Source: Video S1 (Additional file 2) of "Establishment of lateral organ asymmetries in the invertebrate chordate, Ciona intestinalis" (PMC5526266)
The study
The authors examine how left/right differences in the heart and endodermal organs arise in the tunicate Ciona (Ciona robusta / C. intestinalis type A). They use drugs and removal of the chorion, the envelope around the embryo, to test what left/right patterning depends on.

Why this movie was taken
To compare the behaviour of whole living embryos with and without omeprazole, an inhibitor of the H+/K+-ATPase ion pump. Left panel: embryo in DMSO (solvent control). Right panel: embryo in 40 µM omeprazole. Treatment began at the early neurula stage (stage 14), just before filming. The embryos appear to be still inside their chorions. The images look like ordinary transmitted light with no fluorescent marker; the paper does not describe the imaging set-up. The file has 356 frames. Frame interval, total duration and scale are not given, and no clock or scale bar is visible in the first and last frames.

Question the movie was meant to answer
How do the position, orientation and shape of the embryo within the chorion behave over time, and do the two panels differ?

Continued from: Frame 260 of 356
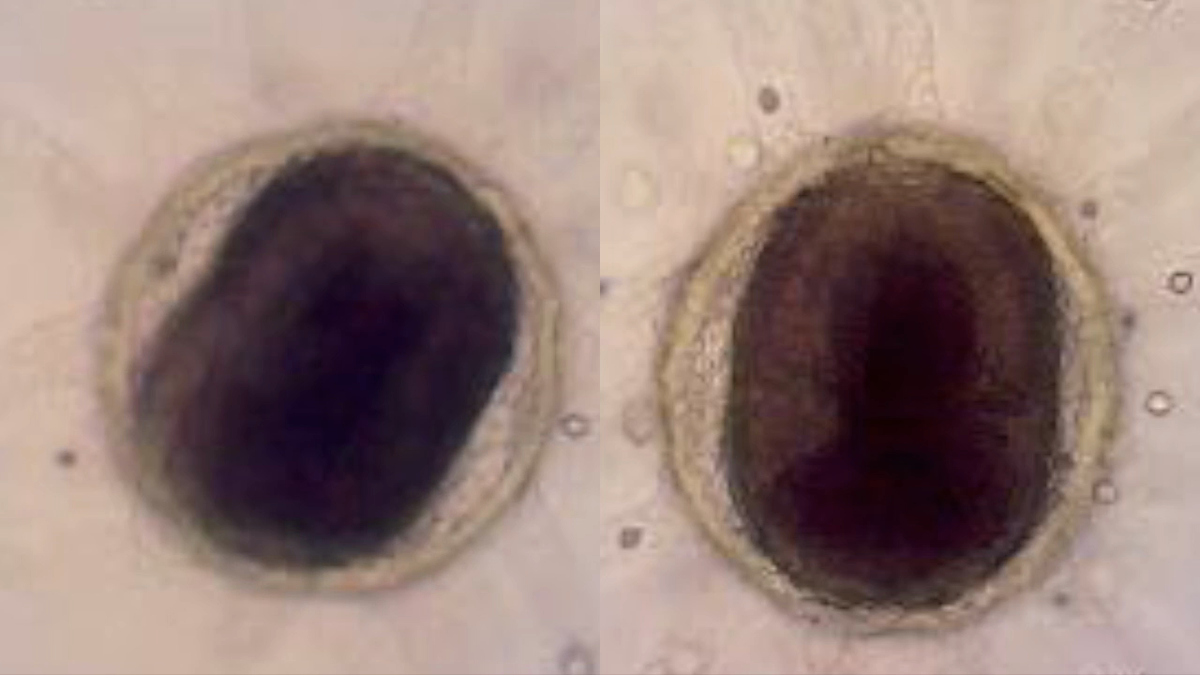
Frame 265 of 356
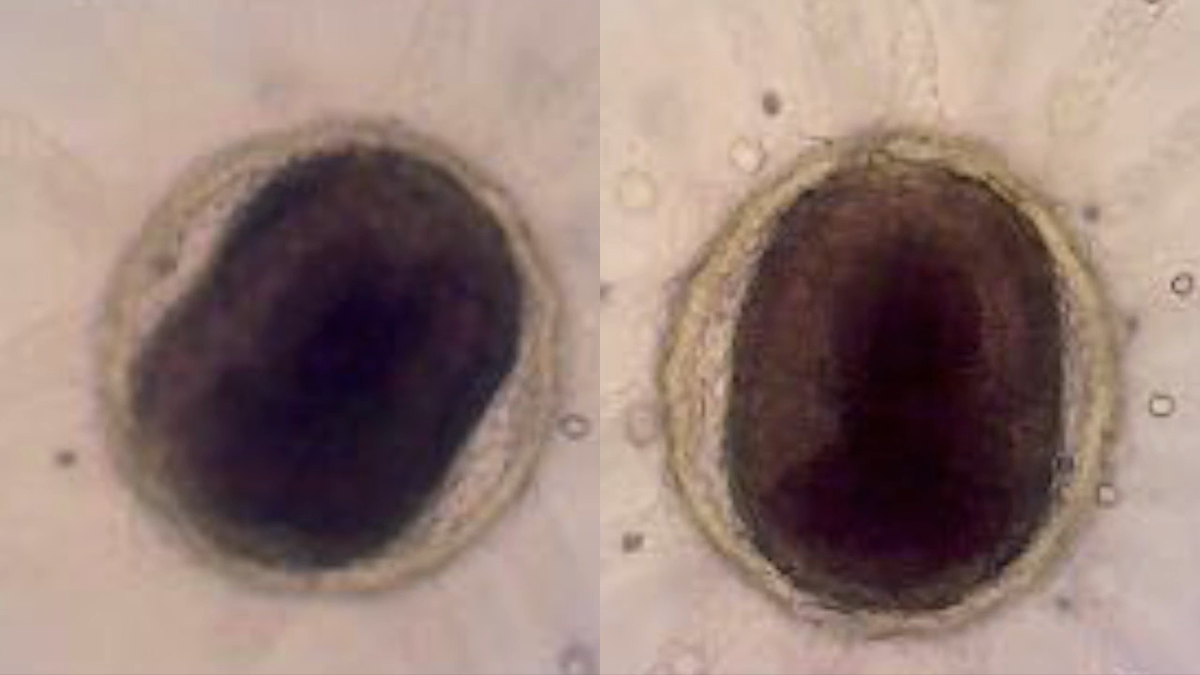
Over these few frames the control embryo tips only about 2 degrees further within its chorion, so its turning is too slow to follow at this spacing and builds up over much longer stretches. The concavity in its upper flank is no deeper at the end than at the start; its edge, and a faint corner on the opposite flank, look crisper as focus shifts slightly. There is therefore no sign of fresh bending between trunk and future tail in this interval, and any roll about the long axis is too small to judge here.

The omeprazole embryo keeps its smooth oval outline, its heading and its perivitelline gaps, and its slight drift is shared with the surrounding particles. Its midline column with the broader base persists under nearly steady focus, which supports reading it as real anatomy that the earlier focus change revealed. The interval adds nothing about whether the drug causes the difference between panels.

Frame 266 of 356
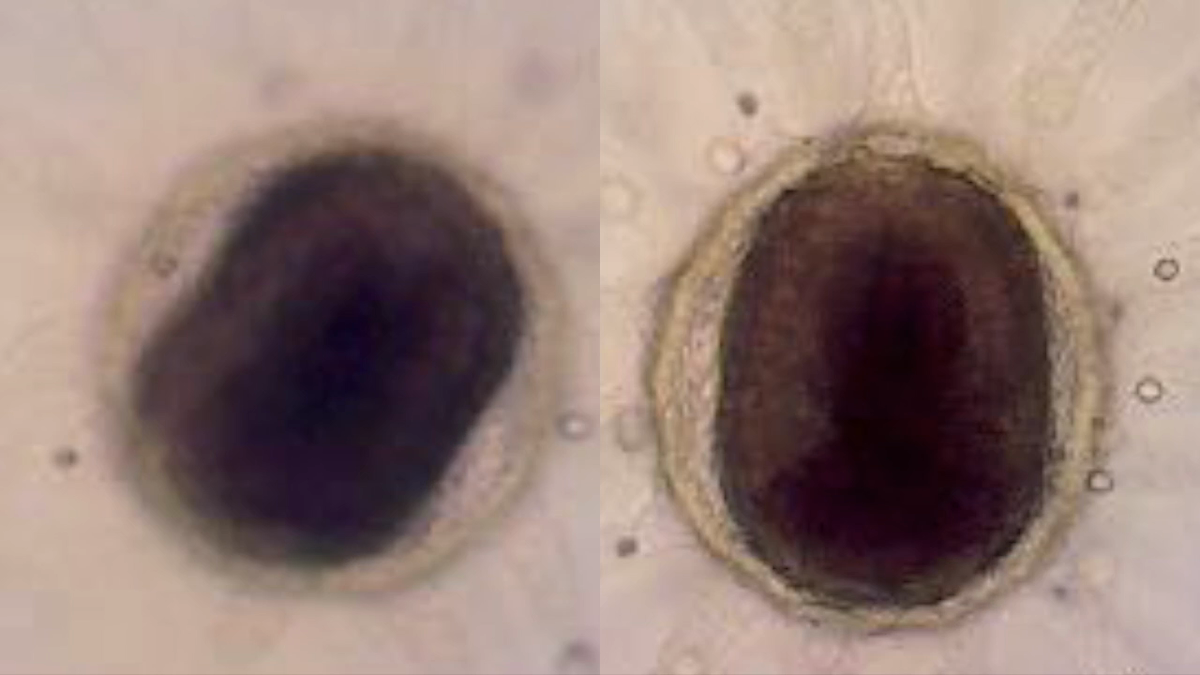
Neither embryo actively turns or visibly changes shape in this single-frame step. The omeprazole embryo shifts and tips very slightly, by about 2 degrees, but the chorion and the particles around it turn in the same direction, so the preparation probably moved and the embryo itself did not roll. Its smooth oval outline, its flanking perivitelline gaps and the midline column with its broader base all keep their relation to one another, which again suggests that the column is fixed anatomy within the body.

The control keeps its oblique lean. Its flank concavity looks softer as the focal plane changes, while a small particle in the adjacent perivitelline gap comes into sharper view. Tissue could not unbend in one frame, so this softening is optical, and the broad concavity itself persists. The difference between panels remains, with no new evidence about its cause.

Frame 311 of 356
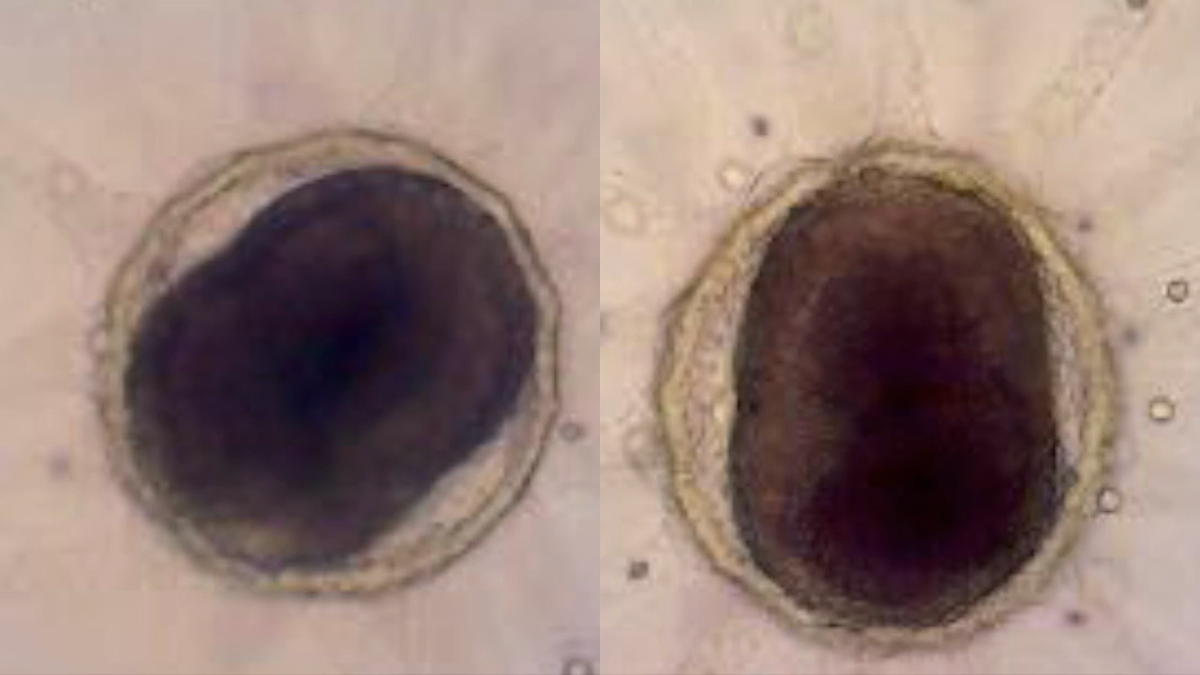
The control embryo keeps turning inside its chorion in both senses. Its long axis leans a further 18 degrees or so, opening perivitelline space above its upper end while the chorion stays in place. It also goes on rolling about its long axis. Partway through, the density lies centrally again, but as a compact oval inside a pale rim and without the broad base seen earlier; the body looks wider there than in the preceding side view. Surface texture still slides the same way, so this is probably the face opposite the one seen at the start, about half a turn on. By the end the density has begun to move toward the flank opposite the one it reached before.

The one-sided concavity becomes shallower, while a dip of similar depth forms on the other flank. That nearly balanced, faint waist fits a trunk-tail boundary seen from above or below, though both dips are still shallow.

The omeprazole embryo keeps its heading but gradually loses its smooth oval outline: it lengthens slightly, one end narrows and a faint indentation appears in one flank. Its surface texture now creeps steadily toward that flank and the dense mass shifts with it, so this embryo is rolling too, in the same sense but far more slowly. Turning toward a side view would by itself bring a bend into profile, so the late indentation is weak evidence for delayed shaping. One embryo per condition cannot link the slower roll to the drug.

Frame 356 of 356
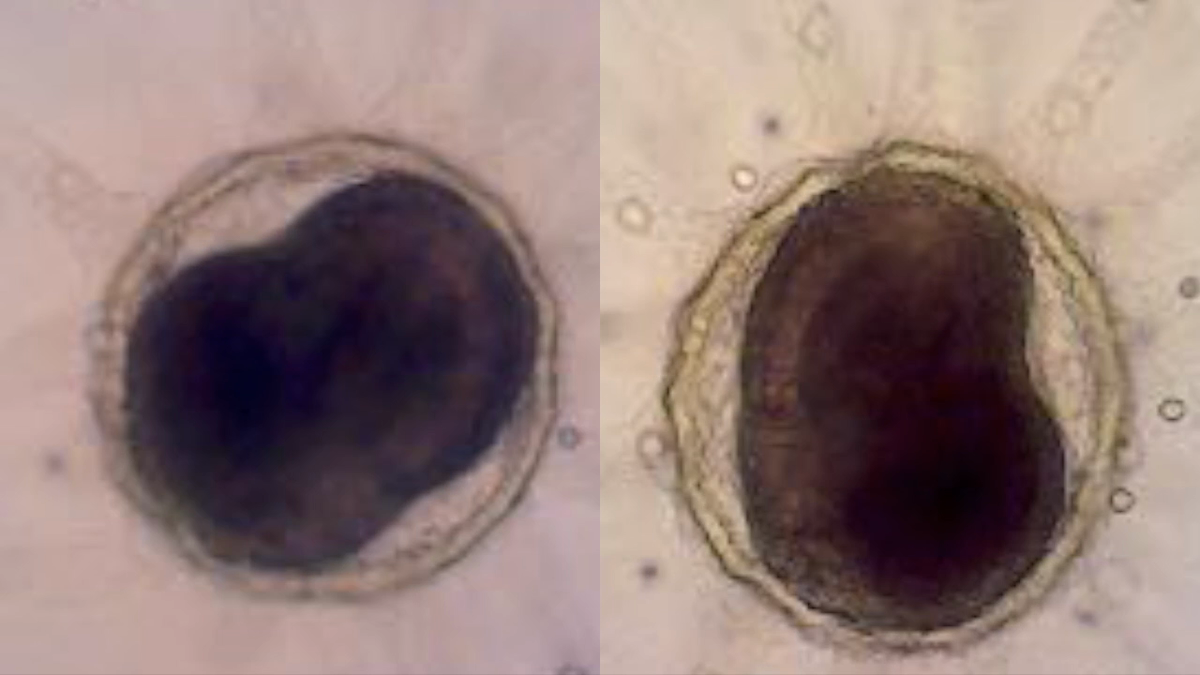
Both embryos are now probably entering the early tailbud stage, with the body bending as trunk and tail begin to separate. In the omeprazole embryo, the faint flank indentation deepens steadily into a one-sided concavity, leaving a narrower, paler end and a broad end holding most of the dense, probably yolk-rich endoderm. The adjacent perivitelline gap widens, while a pale band follows the convex opposite flank. Ascidian tails bend ventrally, so this looks like a side view with the ventral side concave. The dense mass has moved off the midline toward that side, and surface texture has crept the same way in the first part of the interval, so the embryo has also rolled somewhat from its earlier symmetrical view.

In the control, a concavity deepens sharply in one flank and the density gathers beside it toward the lower end, again with a pale band along the convex side. The density now lies on the flank opposite the one it reached in its first side view, which fits about three-quarters of a turn of roll in all. Its long axis leans about 7 degrees more and then holds nearly steady.

Both concavities deepen within this same stretch and reach a similar depth, about 7 to 8% of the body's width, so the final frames show no clear delay under omeprazole. The control's much greater turning, both lean and roll, is the main difference, but one embryo per condition cannot establish a drug effect, and left/right identity cannot be read here.

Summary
Each *Ciona* embryo develops inside an acellular chorion, where the perivitelline space lets the body turn and change shape. From frame 1 to about 145, both bodies stay compact and tailless, probably neurulating. A dense midline column with a broader base becomes visible in each, and neither embryo turns clearly.

From then on the control turns in two ways within its stationary chorion. Its long axis leans by about 55 degrees in all, most of it before frame 331. It also rolls about its long axis: from about frame 160, surface texture slides across the body in one direction while the density goes from central (frame 171) to one flank (about 240), back to central with a different shape (about 290) and on to the opposite flank (about 345). That amounts to roughly three-quarters of a turn. Epidermal cilia drive such a roll in *Halocynthia*, but none are visible here.

The omeprazole embryo keeps nearly the same heading after the early frames. It rolls in the same sense, but only from about frame 200 and probably by no more than a few tens of degrees. Between frames 311 and 356 both bodies become clearly concave on one flank, probably entering the tailbud stage. Without a frame interval, rates in real time are unknown.

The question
The movie answers the question for these two embryos. Position and orientation differ: the control leans and rolls within its chorion (compare frames 126, 171, 240, 290 and 345), whereas the omeprazole embryo turns little and late, its jumps being shared with chorion and particles. Shape differs less. The control's early flank dips stay within about 3% of body width and change as different sides come into profile; the lasting concavities deepen over the same frames in both embryos and end at a similar depth, so frame 356 shows neither arrest nor a clear delay of shaping. The amount of roll is an estimate, because opaque tissue and shifting focus hide landmarks. One embryo per condition cannot show that omeprazole caused the difference, and left/right identity is unreadable.

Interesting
First, the reduced rolling under omeprazole suggests that proton-pump activity might affect neurula rotation. Proton pump inhibitors given to *Ciona* neurulae alter organ symmetry, as early chorion removal does, and in *Halocynthia* left-sided Nodal expression appears to need contact between left epidermis and chorion (PMC8276506). Confidence in the difference between these embryos is fairly high, in a drug cause low. The two panels refocus and jump independently, so even matched timing is uncertain. Many time-matched embryos, with high-speed imaging of cilia, would test this.

Second, with the denser ends taken as equivalent, the main concavities at frame 356 lie on opposite flanks. Both embryos started from a similar symmetrical view and rolled in the same sense, so the control's additional turn of around half a circle could account for it. If both concavities are ventral, the two embryos now show opposite sides to the viewer. Confidence is moderate. Dorsal and anterior markers, scored for side down and Nodal expression, would show whether rotation ends at a preferred side.

Third, the control leans as well as rolls. The lean could be a by-product of ciliary rolling in a snug chorion, or of a lengthening body pushing against it. Confidence is low. Ciliary inhibition and tracking of surface landmarks could separate these; dechorionated embryos would test the chorion's role.

